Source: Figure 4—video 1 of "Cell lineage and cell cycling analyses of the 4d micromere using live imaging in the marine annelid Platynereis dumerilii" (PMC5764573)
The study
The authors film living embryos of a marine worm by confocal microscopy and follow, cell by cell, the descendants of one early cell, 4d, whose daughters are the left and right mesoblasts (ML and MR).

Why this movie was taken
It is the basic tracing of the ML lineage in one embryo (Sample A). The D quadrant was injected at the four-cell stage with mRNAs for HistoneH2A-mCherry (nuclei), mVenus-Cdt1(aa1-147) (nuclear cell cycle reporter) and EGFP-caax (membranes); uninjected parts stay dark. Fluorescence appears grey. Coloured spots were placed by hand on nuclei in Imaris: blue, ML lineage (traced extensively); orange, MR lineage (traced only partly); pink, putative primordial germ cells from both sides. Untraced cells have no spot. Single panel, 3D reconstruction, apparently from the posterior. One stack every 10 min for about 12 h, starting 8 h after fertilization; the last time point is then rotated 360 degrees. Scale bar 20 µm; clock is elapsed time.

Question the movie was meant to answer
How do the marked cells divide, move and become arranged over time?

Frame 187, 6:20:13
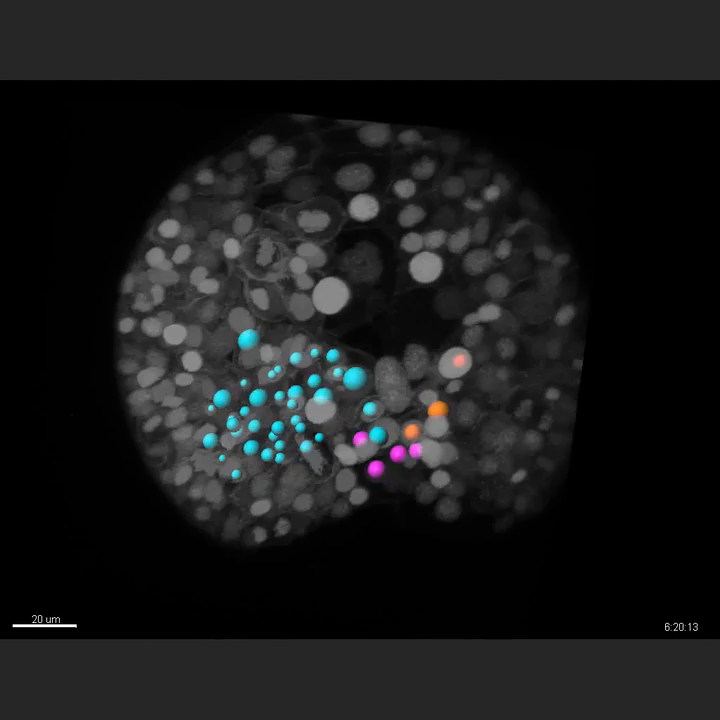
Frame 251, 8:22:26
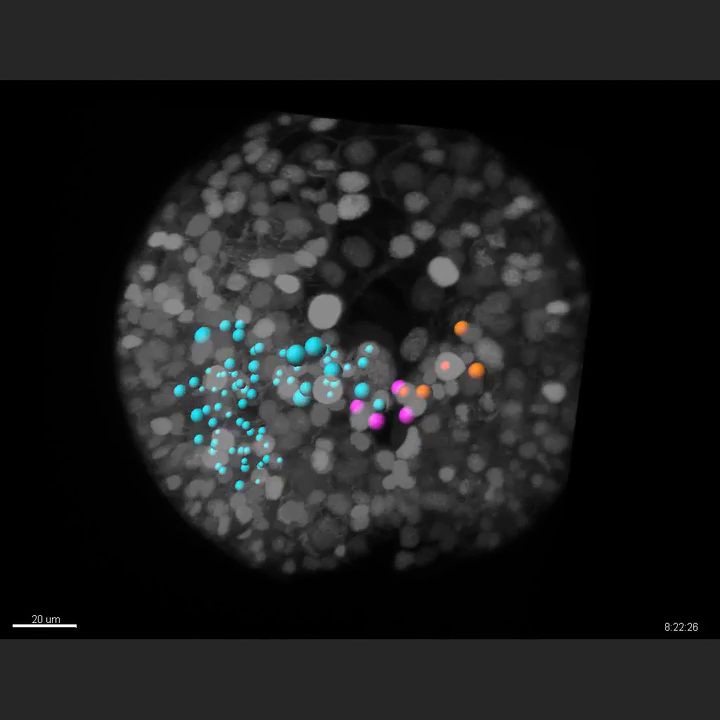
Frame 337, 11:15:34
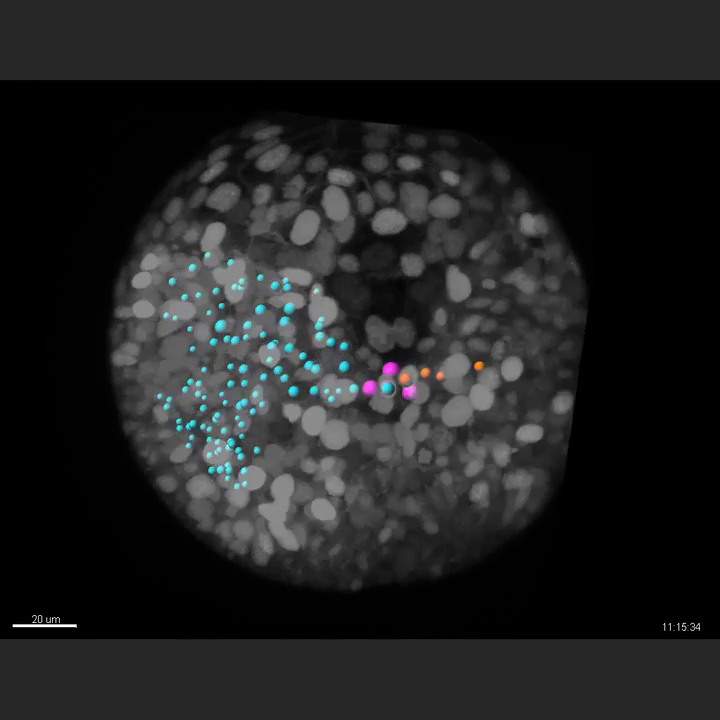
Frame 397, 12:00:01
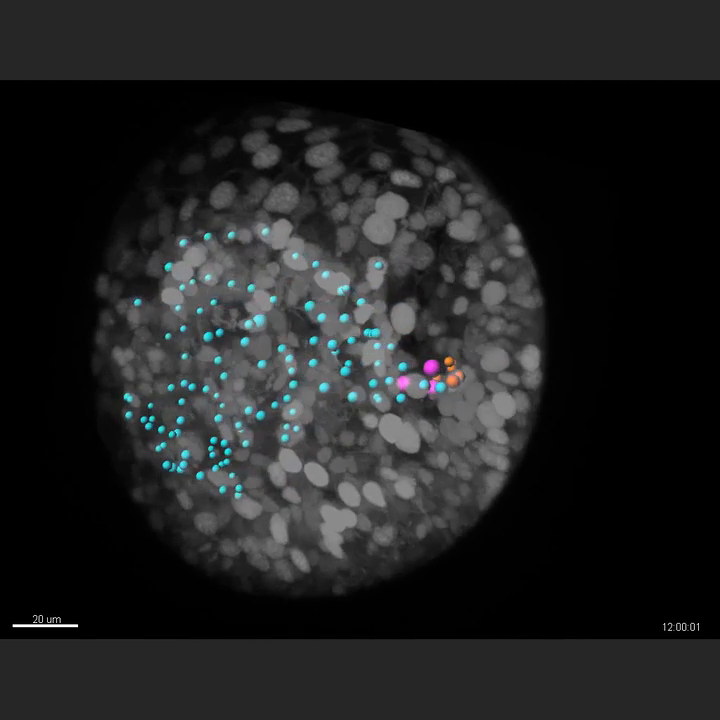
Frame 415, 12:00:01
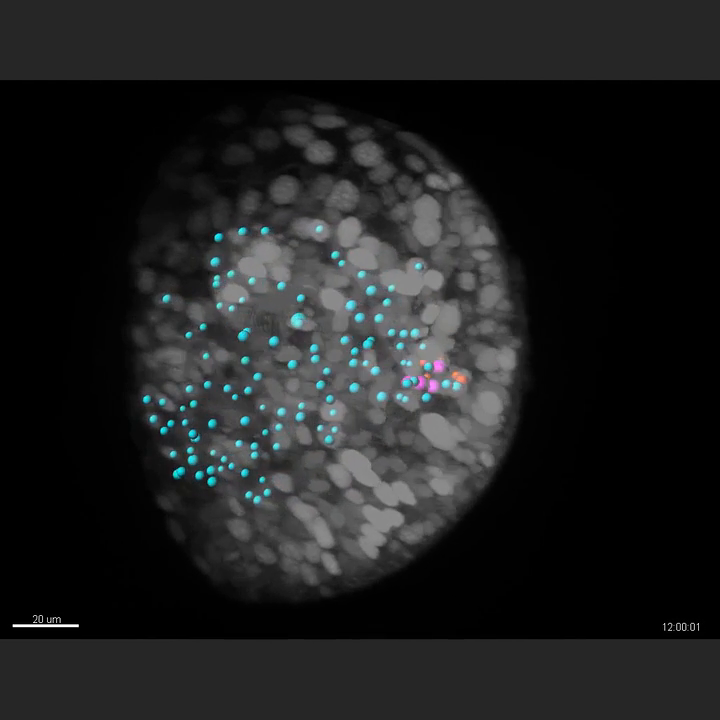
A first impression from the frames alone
ML mesoderm spreads one way: the dorsal edge advances while the ventral edge stays put. Seen: between about 7:48 and 11:38 the dorsal limit of ML spots moves roughly 25–30 µm dorsally (about 7 µm per hour), while the lower limit of the ventral cluster changes by only a few µm. The embryo outline and a large bright nucleus beside the dark posterior area hold nearly the same position through much of this, so whole-embryo drift does not explain it easily. The notes record spreading but not this polarity. Inference: cells at the dorsal front may migrate actively, be carried by flank ectoderm, or be pushed by division against a fixed ventral boundary.

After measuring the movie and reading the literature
Worm muscle-forming layer spreads upward under downward-moving nuclei
In one traced worm embryo, the tissue that will form the left trunk mesoderm expands toward the back while its belly-side edge hardly moves, and most other nuclei seen over the same flank, probably surface cells, move the opposite way, so they are unlikely to be carrying it.

What could not be tested comes first. There is one traced embryo and one side; ectoderm was not tracked in depth; no protrusions could be seen and nothing was perturbed. The observation is firm, the mechanism is open.

The first reader said the left mesoderm spreads one way. It does. Between 7:48 and 11:38 the dorsal limit of the ML nuclei advances at 7.1 µm/h, about 25 µm, while the ventral limit changes by -0.1 µm/h. All three renderings measured agree, including a lateral view (7.2 and 0.4 µm/h), so it is not a trick of the posterior projection. They share the same hand-placed tracks and are not replicates.

Two refinements matter. The ventral edge is largely a different clone, 5ml of the cryptic anterior segment, which barely moves ventrally but advances about 10 µm anteriorly, along the main movie's viewing axis. The polarity survives inside the one dorsal clone measured: 7ml's dorsal limit moves 7.0 µm/h, its ventral limit 0.0. And most of the advance starts around 9 h.

Carriage by flank ectoderm is unlikely. Grey nuclei over the flank move ventrally in 24 of 28 posterior and 31 of 36 lateral tracks, while dorsal-band mesoderm moves dorsally in 8 of 10 and 6 of 6. Optical flow agrees and recovers a known shift. Slip at the front is about 7 µm/h, though the lateral value rests on three tracks, and the ventral band shows no slip in that view. A whole-embryo roll would not give opposed motions. That the grey nuclei are ectoderm is inferred; the paper's cross-sections at 12:00 place the spots beneath ectodermal chaetal sacs.

Division push and active crawling are not separated. Area per nucleus stays near 40 µm2 in the main movie, which either would allow. Nuclei multiplied before 7:48 with little dorsal advance, which speaks against division setting the timing; but two renderings show sizeable early area growth, which weakens this.

The paper says the band 'spreads dorso-ventrally' from 28 to 31 hpf; its figure of another embryo's right side looks mainly dorsal by eye. I found no speed, asymmetry or counter-motion in the passages searched, but Figures 5 to 8 were not opened. In Capitella, mesodermal segments first extend dorsally but not ventrally (PMC2949861), so dorsal-first expansion is known annelid behaviour. What remains is a live measurement in Platynereis and the opposing motion of flank nuclei, found in one embryo; Sample B has no mesoderm spots.

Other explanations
1) Carried by flank ectoderm: against, grey nuclei go ventrally in 24 of 28 (posterior) and 31 of 36 (lateral) tracks, and flow agrees; not excluded at depth. Probability 0.1. 2) Division push against a fixed ventral boundary: for, spots and hull area grow together (posterior 41 spots, 1643 µm2 to 88, 3472; area per spot 40 to 39), and 7ml detections triple. Against, at 5:00-7:48 spots rose 17 to 41 while hull area grew 1295 to 1643 µm2 and the dorsal edge moved only about 1 µm/h; but the 7ml and lateral renderings show larger early area growth (1445 to 2180; 1514 to 2098), which weakens that objection. Boundary never tested. Probability as main motor 0.4. 3) Whole-embryo drift or roll: would move both layers together; they oppose, and the bright nucleus beside the dark area stays. 0.05. 4) Manual spot error or projection: two view angles agree, but both use the same hand tracks. 0.05. 5) Clone identity and anterior motion: partly true for the ventral edge (5ml); the asymmetry remains within 7ml.

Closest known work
Nearest: PMC2949861 (opened), Capitella teleta: mesodermal bands expand circumferentially, 'the first five segments extend dorsally ... but not ventrally' at stage 6, ventrally later. Same: dorsal-first expansion of annelid mesodermal bands. Differs: DiI-labelled larvae imaged as stills, bands from 3c/3d not 4d. Left as new: live speed and onset in one Platynereis embryo, the asymmetry within 7ml, and the opposing motion of other flank nuclei. PMC5764573 (source, opened): dorso-ventral spreading only. PMC4008618 (opened): Platynereis twist/MAPK; recounts FGF-dependent Drosophila mesoderm spreading; no mesoderm tracking in the passages read. PMC8477482 (opened): review, no match to the words searched. PMC8180254 and PMC6805352: title/abstract only.

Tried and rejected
Outline drift measure ran to the panel edge and was useless. First, unvalidated flow was redone with a forward-backward filter and synthetic control; about 30% of points failed and were dropped. Track identities can swap in crowded areas, so edge fits and clone colours carry the main claim. Yellow detection gives false hits in the main movie; spot counts differ between renderings through overlap. Against the reading: ventral-band slip absent in the lateral view; only 3 front tracks there; 2 of 10 posterior front tracks not dorsal; weakest grey bin 3 of 5 ventral; larger early area growth in two renderings. 6ml and 8ml movies were not opened (five-movie limit), so their polarity is untested.

